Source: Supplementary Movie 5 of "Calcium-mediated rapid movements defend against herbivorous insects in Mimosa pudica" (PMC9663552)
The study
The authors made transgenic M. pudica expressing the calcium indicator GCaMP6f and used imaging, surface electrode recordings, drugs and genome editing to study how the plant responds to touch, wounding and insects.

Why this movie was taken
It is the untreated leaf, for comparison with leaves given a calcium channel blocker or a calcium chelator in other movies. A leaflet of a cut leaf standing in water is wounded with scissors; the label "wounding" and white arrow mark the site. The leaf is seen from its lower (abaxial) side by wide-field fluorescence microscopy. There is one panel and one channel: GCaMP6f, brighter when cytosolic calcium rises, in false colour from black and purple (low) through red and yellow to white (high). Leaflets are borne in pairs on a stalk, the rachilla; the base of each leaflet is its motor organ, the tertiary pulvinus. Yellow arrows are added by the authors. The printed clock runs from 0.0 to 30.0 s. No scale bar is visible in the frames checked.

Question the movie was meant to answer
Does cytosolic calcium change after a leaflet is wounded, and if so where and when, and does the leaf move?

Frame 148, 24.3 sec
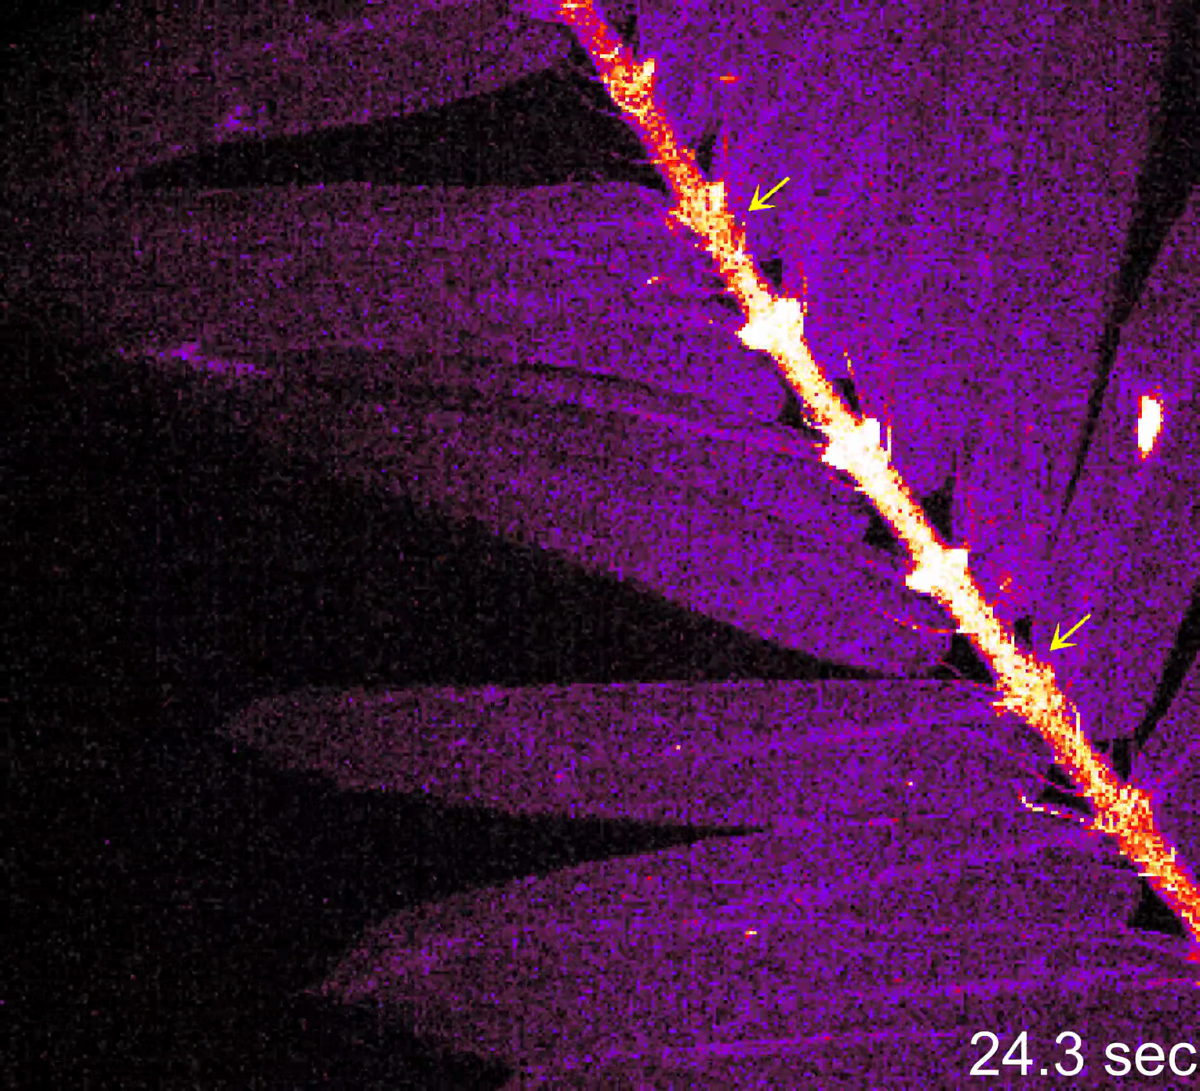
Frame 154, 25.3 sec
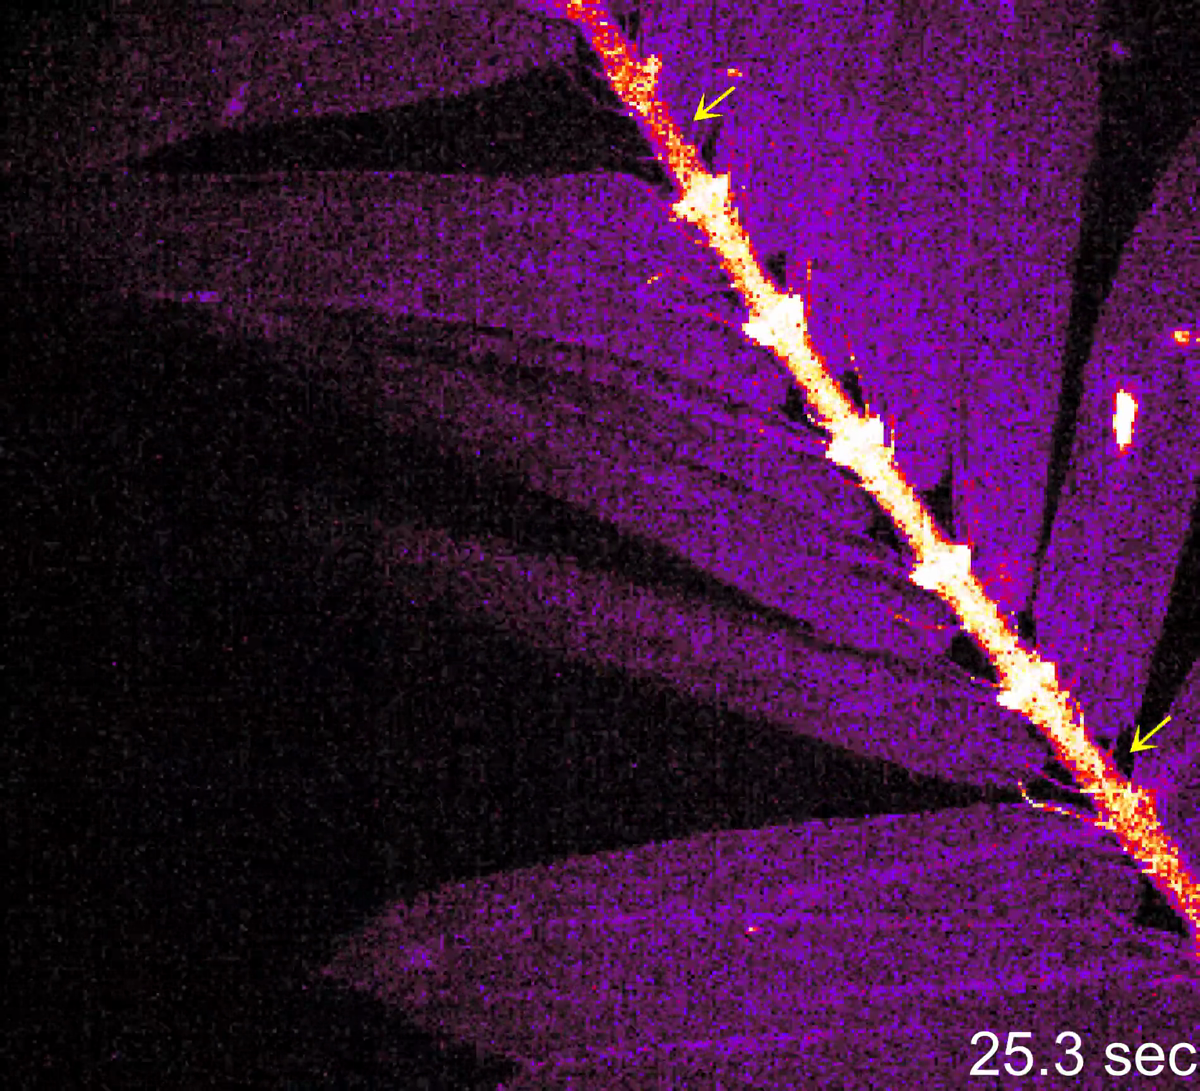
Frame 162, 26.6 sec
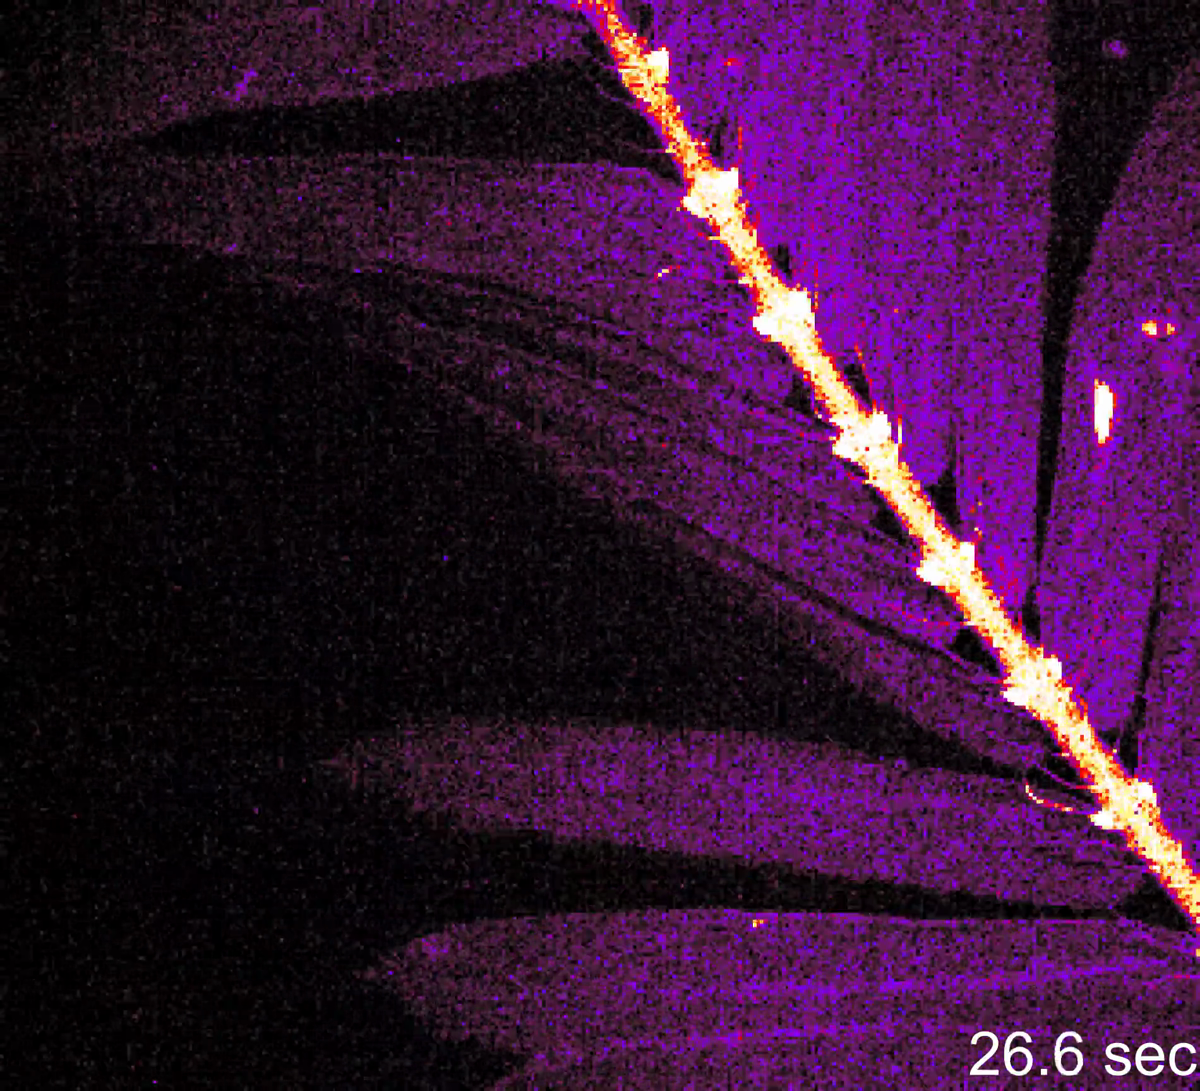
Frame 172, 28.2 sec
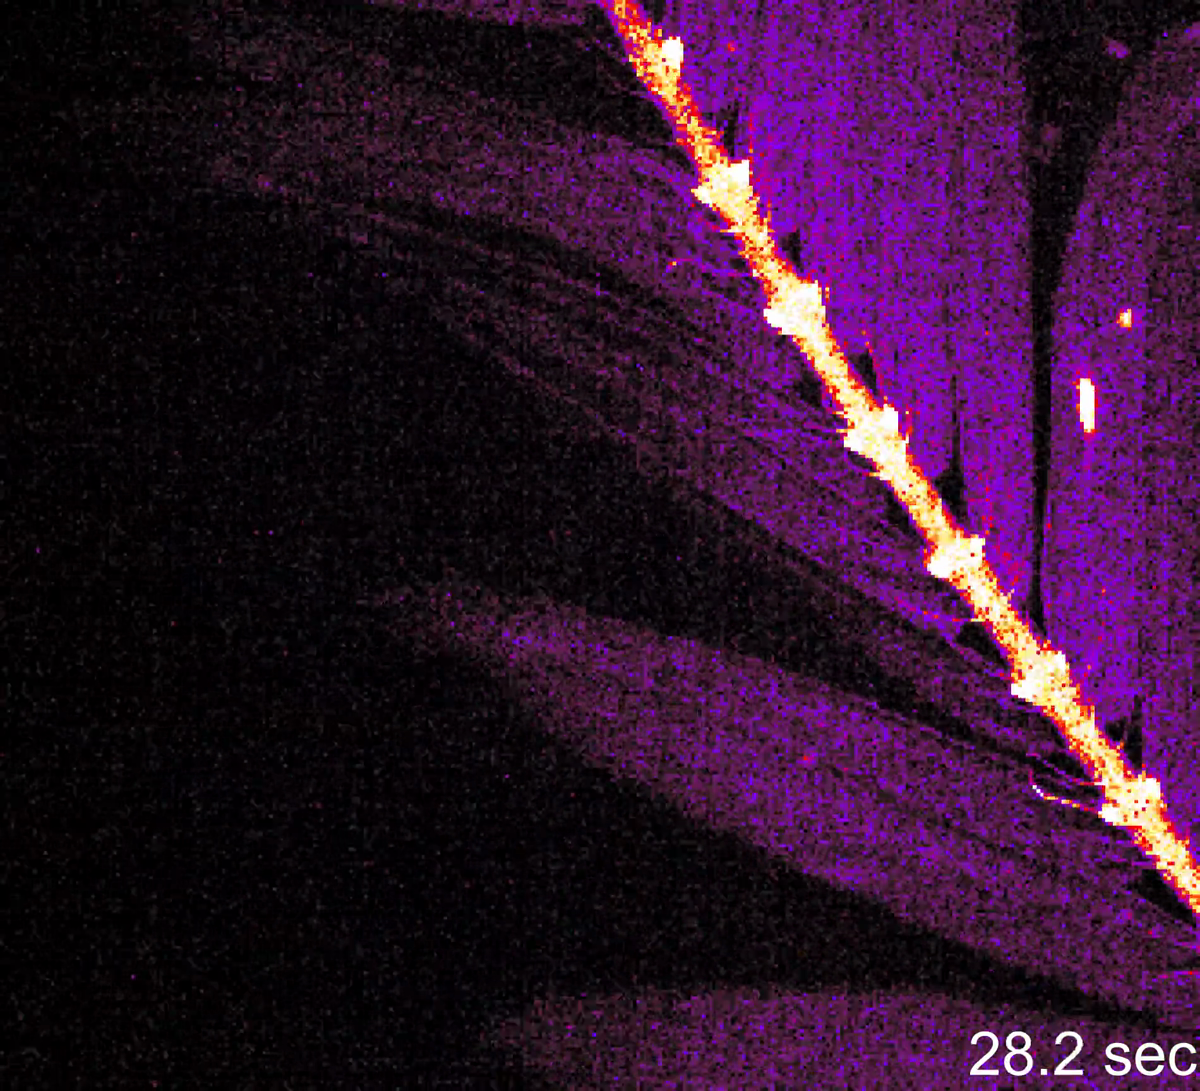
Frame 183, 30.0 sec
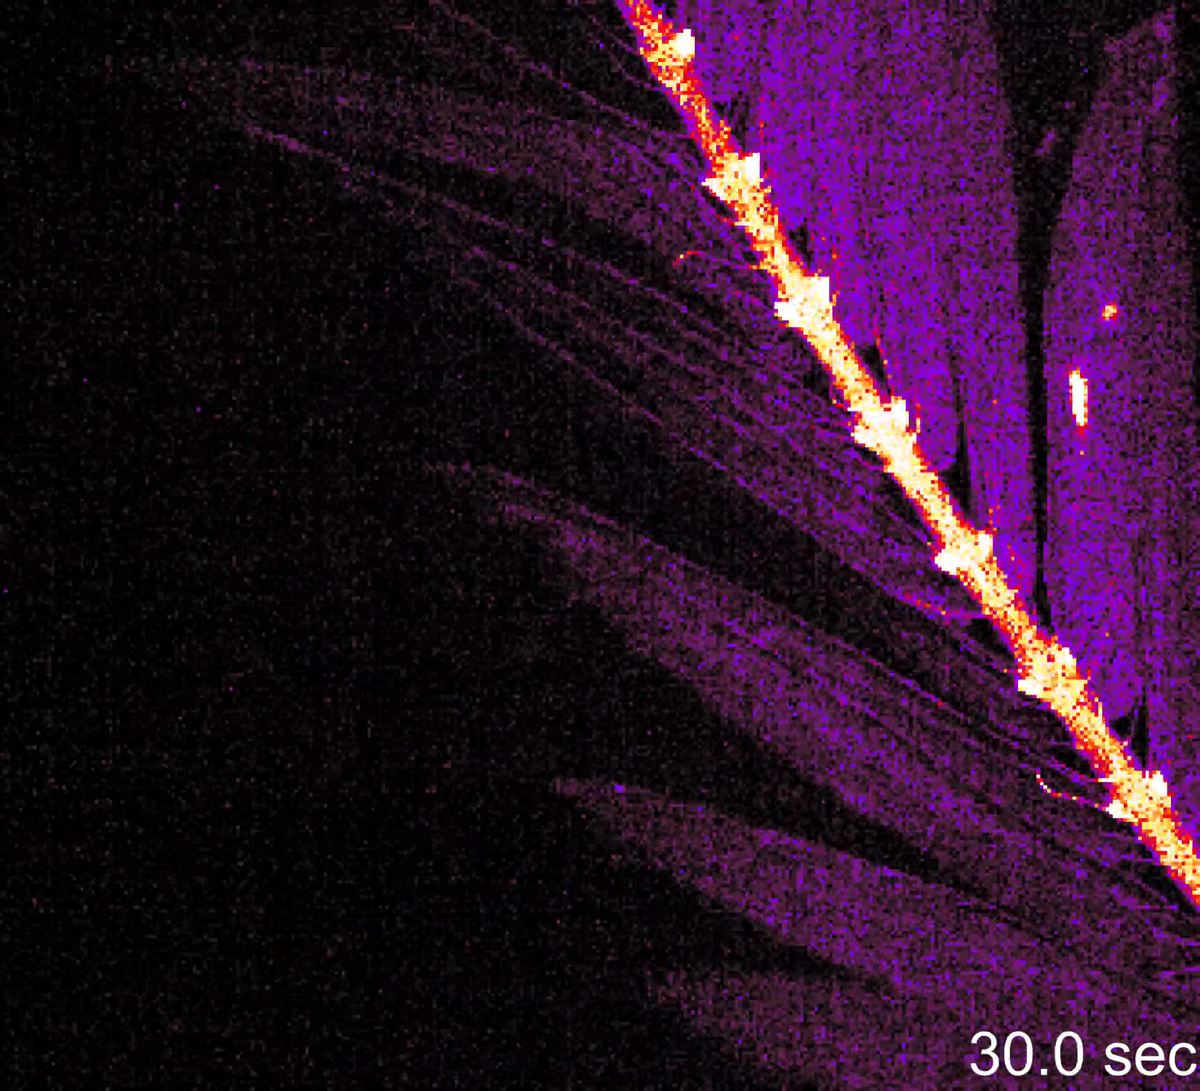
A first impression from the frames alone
The rachilla swings sideways toward the unwounded side, more at the tip than at the base, during folding. From about 25 s the chain of pulvini drifts across its own long axis. By 30.0 s the tipward pulvini have moved roughly twice as far as the most baseward visible one, with little shift along the axis. This looks like a lever turning about a basal point and is not explained in the notes. It could be early action of the secondary pulvinus, out of view, or bending of the rachilla. It could also be passive: uneven leaflet folding on the two sides changing balance, or release of contact forces. The drift seems to start before the baseward calcium front leaves the view, which favours a passive or local cause for its first part.

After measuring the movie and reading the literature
Leaf stalk tilts sideways while leaflets fold
In one movie of a wounded sensitive plant leaf, the stalk carrying the leaflets tilts about two degrees like a lever while they fold, beginning before the visible calcium signal could have reached the stalk's base, so a passive push or release by the folding leaflets is likely but untested.

When a Mimosa leaflet is cut, calcium runs down its vein to the stalk (rachilla), spreads both ways along it, and the leaflets fold pair by pair. The first reader saw the stalk itself swing sideways. What cannot be tested here comes first: the stalk's base is out of view, no leaflets were removed and no force was measured, so the cause is inferred. The one coupling test possible, swing speed against leaflet-motion energy, found no correlation.

The motion is real in this one leaf. Seven of seven pulvini move, 54 px at the tipward end and 25.5 px at the baseward end by 30 s, about 1.1 and 0.5 mm. Six of six points between pulvini show the same swing, so the calcium flash does not create it. Length is constant, and the pattern is a nearly rigid 1.8-1.9 degree rotation with a slight bend. Uniform drift or zoom cannot do this.

It begins at 23.1-24.2 s, depending on method, after the first leaflets start folding and before calcium reaches the last visible pulvinus at 25.7 s. About a quarter of the swing is complete by then at every pulvinus. At its measured speed the front would reach the fitted pivot at about 31 s, or about 29 s if the nearer early fit is used. So the beginning is hard to credit to a calcium-triggered secondary pulvinus, but the remaining three quarters are less constrained.

The cut alone had moved the stalk 18-27 px the same way, so small forces suffice. In one of one lanthanum-treated leaf, cut and displaced but without wave or folding, the stalk stayed put to 30 s; this excludes simple drift but not an active cause, since lanthanum blocks both.

Repetition is weak: none of five other movies shows a comparable swing. Movie 8, with electrodes on the stalk, shows a few pixels of shift toward its wounded side, against a turn away from the wound. Movies 1 and 2 could not be measured reliably.

The best account, at about 55%, is passive: folding leaflets change contacts and loads and the free stalk turns on its base. An active secondary pulvinus remains at about 22%.

No report of the swing was found in the source passages read; Fig. 2a stops before most of it and Fig. 3a shows a curved folded pinna without comment. The nearest papers name the secondary pulvinus as the rachilla's motor or track leaflets, not the axis. It is a minor, probably ordinary effect, useful mainly as a caution for fixed-position calcium measurements on the rachilla.

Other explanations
(1) Active secondary pulvinus (about 22%): for, lever motion about an off-view point and it is the known rachilla-base motor; against, the first 24-26% precedes calcium at P6 and extrapolated arrival at the late-fit pivot is about 30.9 s. A faster hidden signal, or a contribution to the last 1-2 s if the pivot is nearer (28.8 s at 421 px), is not excluded. (2) Active or local bending of the rachilla (about 13%): for, small end curvature, Movie 8's small shifts at about 12-18 s near local folding; against, about 1.7 px bend versus 28 px differential in Movie 5. (3) Scissors-imposed displacement relaxing by itself (about 5%): for, same direction as the cut shift; against, 18 s of stability, and recoil to the pre-cut position would go the other way. (4) Stage drift, zoom, or tracking bias from the calcium flash (under 2%): against, non-uniform shift, constant length, quiet baseline, and the same swing at 6 of 6 points between pulvini. (5) Turning away from the wound (about 3%): 1 of 1 other leaf with a measurable shift went toward its wound.

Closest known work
Nearest: PMC7284940 (opened, passages) names the secondary pulvinus at the rachilla-petiole junction as one of three motor organs. Same: the rachilla can be moved at its base. Differs: no tracking of the axis during folding. PMC11516152 (opened, passages) tracks leaflet fold angles after wounding, poking and air, and says secondary pulvini move the rachis; it does not, in the passages read, measure a sideways axis swing. PMC9663552 (source, opened, passages): same leaf, no swing reported. PMC5377328 (opened): no match for secondary pulvinus, pinna or rachilla. PMC10198565: search opening only. Left as new: the measured size, near-rigid form and timing of the swing relative to the calcium front, in one leaf.

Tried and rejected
Drift, zoom and foreshortening: rejected. Flash bias: tested between pulvini, rejected for the total swing; single-edge early pivots are too noisy to use (324-2880 px at 24.9-25.7 s). Step-by-step coupling of swing speed to leaflet motion: not found. Blob tracking in Movies 1 and 2: jumped onto folded leaflets, then biased by the flash; an apparent +9 px step in Movie 2 coincides with the flash and is not counted. Movie 8: pulvinus-level rows give up to 13 px and are inflated by shape change; cleaner rows give about 2-5 px, and the basal rows (420-460) and one row at 220 give no shift over 1 px. Last speeds in a check (-37, -77) are smoothing edge artefacts. Recoil to the pre-cut position: wrong direction. Repeated frames: none in Movies 5 or 6.

